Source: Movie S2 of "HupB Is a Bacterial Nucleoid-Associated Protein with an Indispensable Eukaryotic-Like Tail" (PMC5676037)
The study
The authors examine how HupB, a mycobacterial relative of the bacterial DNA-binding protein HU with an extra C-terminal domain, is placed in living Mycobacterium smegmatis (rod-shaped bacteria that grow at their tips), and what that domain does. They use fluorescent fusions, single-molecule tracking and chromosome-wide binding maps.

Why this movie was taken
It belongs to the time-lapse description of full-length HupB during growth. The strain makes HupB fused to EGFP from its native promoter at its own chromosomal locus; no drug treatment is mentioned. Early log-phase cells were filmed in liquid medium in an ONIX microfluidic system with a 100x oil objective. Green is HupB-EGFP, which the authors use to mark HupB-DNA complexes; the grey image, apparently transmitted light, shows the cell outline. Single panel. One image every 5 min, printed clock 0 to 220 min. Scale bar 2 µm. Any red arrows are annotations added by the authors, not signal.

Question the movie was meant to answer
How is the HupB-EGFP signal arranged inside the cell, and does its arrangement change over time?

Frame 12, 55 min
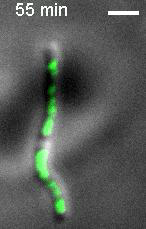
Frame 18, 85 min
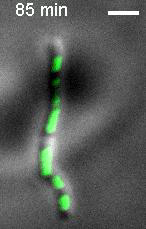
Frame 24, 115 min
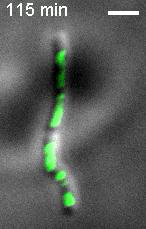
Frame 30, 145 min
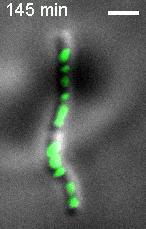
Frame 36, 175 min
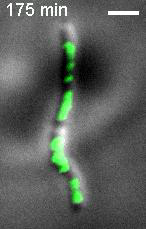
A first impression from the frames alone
HupB at the bend splits and its two parts go to opposite sides, so the boundary moves to a new place. At 85-110 min the clear gap lies between the bend bead and the terminal cluster, with the bend bead close to the large mass. At 110-115 min a faint patch is visible on the terminal side of the bend bead. By 125 min the bend bead has docked against the large mass, and the patch lies beside the terminal cluster, where it brightens. By eye, bead and patch go from roughly 0.7 to 1.3 µm apart in about 10 min, mostly in opposite directions. The old gap fills while a new one opens about one bead length nearer the mass and then lasts to 220 min. Cell elongation is far too slow to do this. A possible reading is that a last tethered or late-replicated stretch of DNA resolves and is pulled into the two sister domains, so the final boundary is set by DNA resolution and not by the first visible gap. HupB unbinding at one site and binding at another remains possible.

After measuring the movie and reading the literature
Long-lasting gap in DNA-marking signal fills again
In one growing mycobacterium, a dark gap in the signal of a DNA-binding protein that had lasted 50 minutes filled in within about 10 minutes while a new gap opened about 0.8 µm away and stayed to the end of the film, so a clear and long-lived gap was not yet the lasting boundary.

The decisive tests, a DNA stain, a terminus marker and faster frames, do not exist for this film, so no cause is shown.

The movie shows two M. smegmatis cells end to end, HupB-EGFP marking the nucleoid as beads. The question is whether, in the lower cell, a bead at the bend splits between two future sister nucleoids and so moves their boundary.

The splitting story fails as written. At 120 min three objects are present: a bright bead emerging from the mass, the dimming bend bead and a faint patch. At 125 min only the outer two remain, so both existed before the bend bead was lost. It may have merged with its mass-side neighbour, been shared, or lost HupB. Saturation prevents a mass balance. A shallower gap also stood near the 'new' place at 5-20 min.

The boundary does move. A gap as dark as background sits at 1.2-1.5 µm from the lower end of the signal in all 11 frames from 70 to 120 min. It then fills while another opens near 2 µm and holds for the last 20 frames. The bend zone falls from 136 to 9 between 115 and 130 min as the old gap rises from 35 to 89. The frame 24 to 26 change is the largest of 43 in this region, 54.5 against a median of 16.7.

Does it repeat? The authors arrow four separation events in their two movies. A deep gap of 40 min or more was abandoned before the arrowed one in two, both in this film; the upper cell's case is dim and noisy. It was absent in one (S1, 160 min) and untestable in one (S1, 0 min). After its arrow the S1 gap never closes, while the upper cell here steps again at 205 min.

The source paper says complexes constantly diverge and merge, and its 125-min arrow marks this event. Fig 3B appears to plot the upper cell; the lower cell is not plotted, and the abandoned gap is not described in what I read. A later paper on the same species repeats the splitting-and-merging description. E. coli work on late intersister links is cited elsewhere but could not be opened.

I conclude that this is most likely ordinary bead merging around separation. What is left is a caution from one clear cell: a gap lasting 50 min was not the lasting boundary. Release of a last DNA link stays possible but untested, and HupB sites thin out towards the terminus, so the bead is a poor marker for it. No division was filmed.

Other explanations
1. A last linked or late-replicated DNA stretch resolves and recoils into both sisters (the reader's reading): about 15%. For: speed, persistence, timing at the authors' separation mark. Against: three objects at 120 min; the gap returns near an earlier position; HupB sites thin out towards the terminus, so the bead is a poor terminus marker. No marker to test it.
2. HupB unbinds and rebinds on DNA that stays continuous: about 10%. For: the patch keeps brightening for 40 min after the switch. Against: the island disappears while its neighbours brighten in the same steps. Needs a DNA stain; cannot be excluded.
3. Focus, tilt or channel shift at a bent cell: about 10% as main cause. For: transient about 1.5 px green displacement at frame 25, out-of-line bend, saturation. Against: the new layout lasts 20 frames and axial positions are shift-proof.
4. Bleaching, display scaling or repeated frames: under 2%. Total signal rises and every frame differs from the last.

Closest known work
Nearest: PMC5676037 (source, opened): same film, beads diverge and merge, this separation is arrowed, and the upper cell's shifting dark bands appear plotted in Fig 3B. Left as new: only that in the lower cell a gap of 50 min closes as another opens about 0.8 µm away.
PMC10028186 (opened): M. smegmatis beads constantly split and merge, then two clusters at daughter separation (155 ± 31 min for HupB); no account of abandoned gaps in passages read.
PMC6761567 (opened): HupB-EGFP beads in microfluidics under drugs, replisomes split and merge; different question.
PMC7858621 (opened): HupB-EGFP as chromosome marker, replisome splitting; no boundary dynamics in passages read.
PMC12014288 (opened): pneumococcal nucleoids change shape and split late; different species.
PMC3670778 and PMC3041144 (E. coli nucleoid dynamics; late-splitting intersister 'snaps'): cited in PMC6761567, could not be opened; by title, abrupt release of late links is a known idea in E. coli. PMC6056748 opened, no matching passage.

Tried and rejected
Background phase correlation as a drift reference: rejected, the background crop barely moved when the cell jumped 3 px (frame 32); axial coordinates used instead. Fluorescence budget for 'bead = docked part + patch': rejected, saturation. First script failed on a scale-bar crop. Change score in a check (upper block) was capped by a coding error and discarded; a check replaces it. Distance to the between-cell gap jumps by up to about 0.6 µm between frames, so it is not relied on. Gap tracker splits the wide S1 gap into separate minima and links the upper gap across its 205-min step; those two outputs were read against the images. Splitting into exactly two parts: rejected on the three objects in frame 25. Bleaching and the arrow overlay: rejected.

